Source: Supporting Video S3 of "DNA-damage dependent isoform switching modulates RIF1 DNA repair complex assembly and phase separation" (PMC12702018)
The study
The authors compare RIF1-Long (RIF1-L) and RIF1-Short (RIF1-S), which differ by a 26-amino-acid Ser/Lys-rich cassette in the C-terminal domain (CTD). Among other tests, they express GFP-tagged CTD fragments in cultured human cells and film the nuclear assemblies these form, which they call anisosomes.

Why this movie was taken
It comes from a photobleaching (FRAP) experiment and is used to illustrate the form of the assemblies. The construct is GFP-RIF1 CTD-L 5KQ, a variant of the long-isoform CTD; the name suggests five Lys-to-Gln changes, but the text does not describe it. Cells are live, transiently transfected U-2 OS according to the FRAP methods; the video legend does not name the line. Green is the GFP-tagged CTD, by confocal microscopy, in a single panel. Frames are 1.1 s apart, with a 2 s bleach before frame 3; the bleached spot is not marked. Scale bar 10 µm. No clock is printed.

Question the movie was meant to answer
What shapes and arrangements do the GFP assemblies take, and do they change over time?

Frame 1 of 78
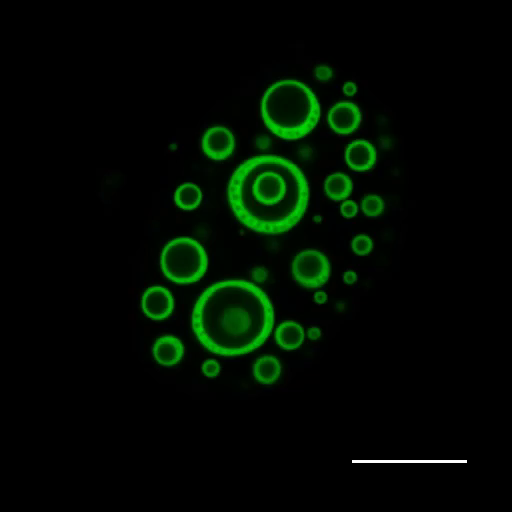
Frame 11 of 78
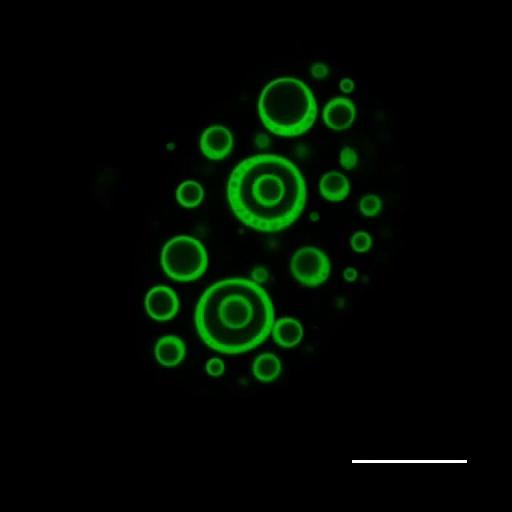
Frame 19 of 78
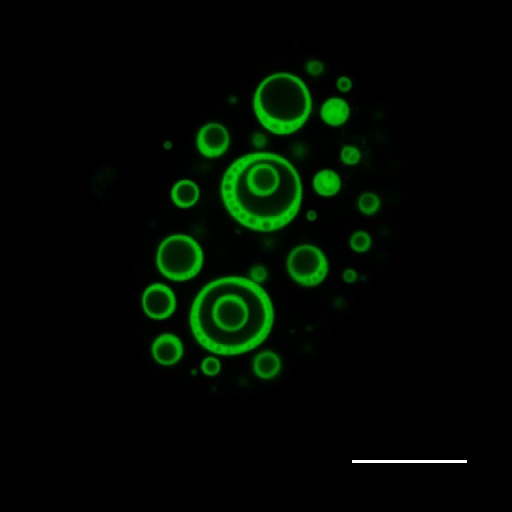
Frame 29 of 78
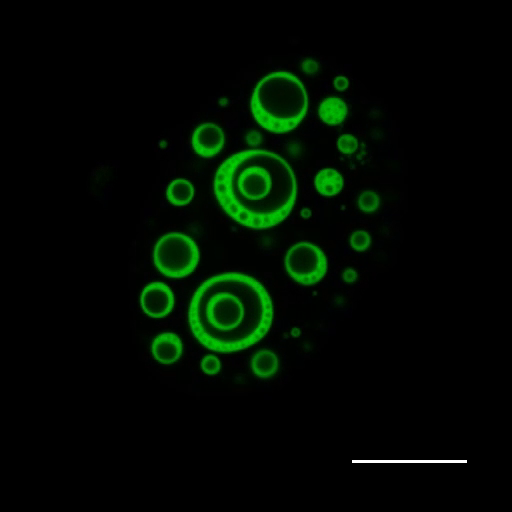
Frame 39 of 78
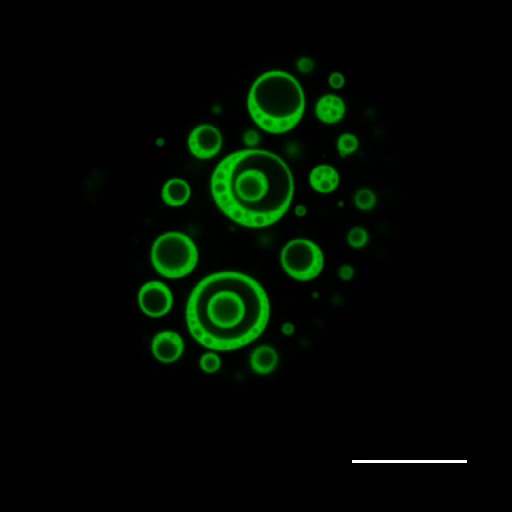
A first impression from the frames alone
Ruptures cluster around the bleach site, and the two nearest shells fail almost together after a delay. Seen: the two shells flanking the bleached one, each roughly 3-4 µm away centre to centre, still have lumens in frame 14 and have lost them by frame 16, about 12-15 s after the bleach. The next large rupture is the upper nested shell (frames 42-45), whose near edge is about 5 µm from the bleach. No shell in the lower or left half of the group clearly loses its lumen. The notes say lumen loss needs no direct bleach but do not address this clustering, synchrony or delay. Inference: something could spread from the bleached shell, such as a reactive photoproduct, released CTD or lumen material, or a local change in chromatin, and weaken neighbouring walls. Heat alone should dissipate much faster than 12 s. Three events in one cell could be chance, a small shell about as near survives, and the companion movies show changes before or away from the bleach.

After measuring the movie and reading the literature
Neighbours of a bleached hollow droplet change shape
After a laser bleached one hollow protein shell in a living nucleus, the two nearest unbleached shells grew thin on the side facing it and collapsed within about one second of each other some 14 seconds later; the thinning shift recurred clearly in one of two comparison movies and the nearby collapses in the other, so a cause is not proven.

RIF1 CTD anisosomes are hollow liquid shells in the nucleus. One was bleached here; the authors did not analyse its neighbours. No sham bleach or usable unbleached control exists among the movies, so cause is untested. One test went against it: in S4, rupture time is unrelated to distance from the bleach.

The first reader's events are real. The two flanking shells, 3.6 and 3.75 um away, collapse one frame apart, 14-15 s after the bleach. The nested shell opens at frames 43-44. Eleven of 14 lumened unbleached shells survive, one at 4.5 um. The chance of three ruptures ranking so near is 0.01-0.02, tested post hoc.

Measurement adds something. The flanking shells do not fail after a silent delay: their lumens move steadily toward the bleached shell. In the upper one the facing wall falls from 138 to 80 grey levels while the opposite wall rises from 133 to 168 and thickens, with total signal unchanged. All three shells within 5 um shift this way. Between frames 6 and 14 the shifts of 13 shells converge within about 1.3 um of the bleach (P=0.004), but without the flanking pair this is only suggestive (P=0.07), and other windows are weaker.

Companions give split support. In S4 (CTD-S) lumens are not aligned before the bleach and turn toward it within 5-15 s, graded with distance (P=0.0009); yet its ruptures occur everywhere, and one shell was solid before the bleach. In S5 (CTD-L) the only three unbleached ruptures lie within about 6 um, 80-100 s after the bleach, but alignment is not significant and one shell broke with almost no shift. So drift holds in 2 of 3 movies, near-only rupture in 2 of 3, both in 1 of 3, one cell each. Facing-wall dimming in S4 and S5 may partly be exchange of bleached molecules.

My reading: the bleach leaves a local disturbance that drives wall material in near neighbours away from it, and a thinned shell may then break. Drift is seen; rupture by thinning and the messenger are inferred. Gradient-driven condensate flow is known in vitro. Stray light is not excluded, though facing walls are not dimmed at once. Spontaneous cycling, reported in the paper, is about as likely an account of the pairing.

The paper's text and Fig. 7 treat bleached shells only. Six searches found no report of such remote effects. The deciding test is bleaching empty nucleoplasm, plus unbleached cells, at matched dose.

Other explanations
1. Spontaneous closure and reopening that happened to pair here (about 0.45 for the rupture pairing). For: the paper reports spontaneous cycles; in S4 shells at 10.2 and 12.6 um ruptured about 10 and 30 s after bleach, and one was already solid before it. Against: rank P 0.01-0.02 here, S5 clustering, and the directional drift. Not separable without unbleached cells.
2. Stray bleach light on facing sides (about 0.2 as the source of damage). Against simple bleaching: in frame 2 the upper shell's facing wall matches the opposite one (138, 133) and dims later; the first post-bleach S4 image shows no shift. Stray-light damage with delayed flow is not excluded.
3. Exchange of bleached dark molecules into facing walls, an optical effect (about 0.2 as whole explanation; likely contributes in S4 and S5). For: the S4 shell at 3.9 um loses facing signal (88 to 62) with none gained opposite (82 to 79), and the nearest S5 shell likewise (107 to 77; 119 to 116). Against in the main flanking shells: opposite walls gain what facing walls lose and the lumen edge moves.
4. Fusion as trigger of the lower shell (about 0.15): it absorbed a small shell in frames 4-6. Cannot explain the upper one.
5. Focus drift or display artefact (under 0.05): single shells shrink and fill in one frame while others hold.

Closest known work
Nearest opened: PMC11082165, BSA condensates swim in solute gradients by solutal Marangoni flow toward conditions favouring dissolution, including toward an active droplet. Same: gradient-driven flow between droplets. Different: purified protein, whole-droplet motion, no lumen, no laser, no rupture. PMC12702018 (source, opened): same bleach-induced collapse and spontaneous cycles; nothing found on neighbours. Left as new: lumens of unbleached shells in a living nucleus shifting toward a bleached shell, and collapse of the two nearest.
Abstract only: PMC10275875, vacuoles in DNA droplets grow and pop, enzyme-driven, no neighbour effect; PMC10402192, ion gradients transport condensates; PMC11465050, hollow anisosome-like poly-PR condensates. Six searches, so absence in print is provisional.

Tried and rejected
Rupture time against distance in S4: none (rho 0.07, P=0.81). Space-time clustering of S4 ruptures: none (Mantel r 0.03, P=0.38). Main drift from frames 1-2: P=0.10 with 13 shells and best point about 4 um from the bleach; 0.019 without the fusing lower shell; frame 2 to 14 over 14 shells, rho -0.33, P=0.25. Frames 1-2 to 8-9: P=0.30. Later windows show no distance-graded approach; in frames 45-76, without the two shells that fused, nearer lumens move back (rho 0.85). S5 later windows: P=0.51 and 0.24; its pre-bleach shifts were graded with distance the other way (rho 0.56, P=0.04). The facing-wall reading of the nested shell at frame 40 is invalid: it caught the inner ring.
A haze near the bleach rises from 2.5 to 3.8 by frame 16 with fine specks, but was 5.7 before bleach, so may only be recovery. The automatic S5 rank (P=0.25) is invalid because two touching small shells failed segmentation; by hand the ranks are 1, 4, 5 of about 24, P about 0.005 (about 0.03 if only some 14 clear donuts count); two shells at 5.3-5.4 um survived.

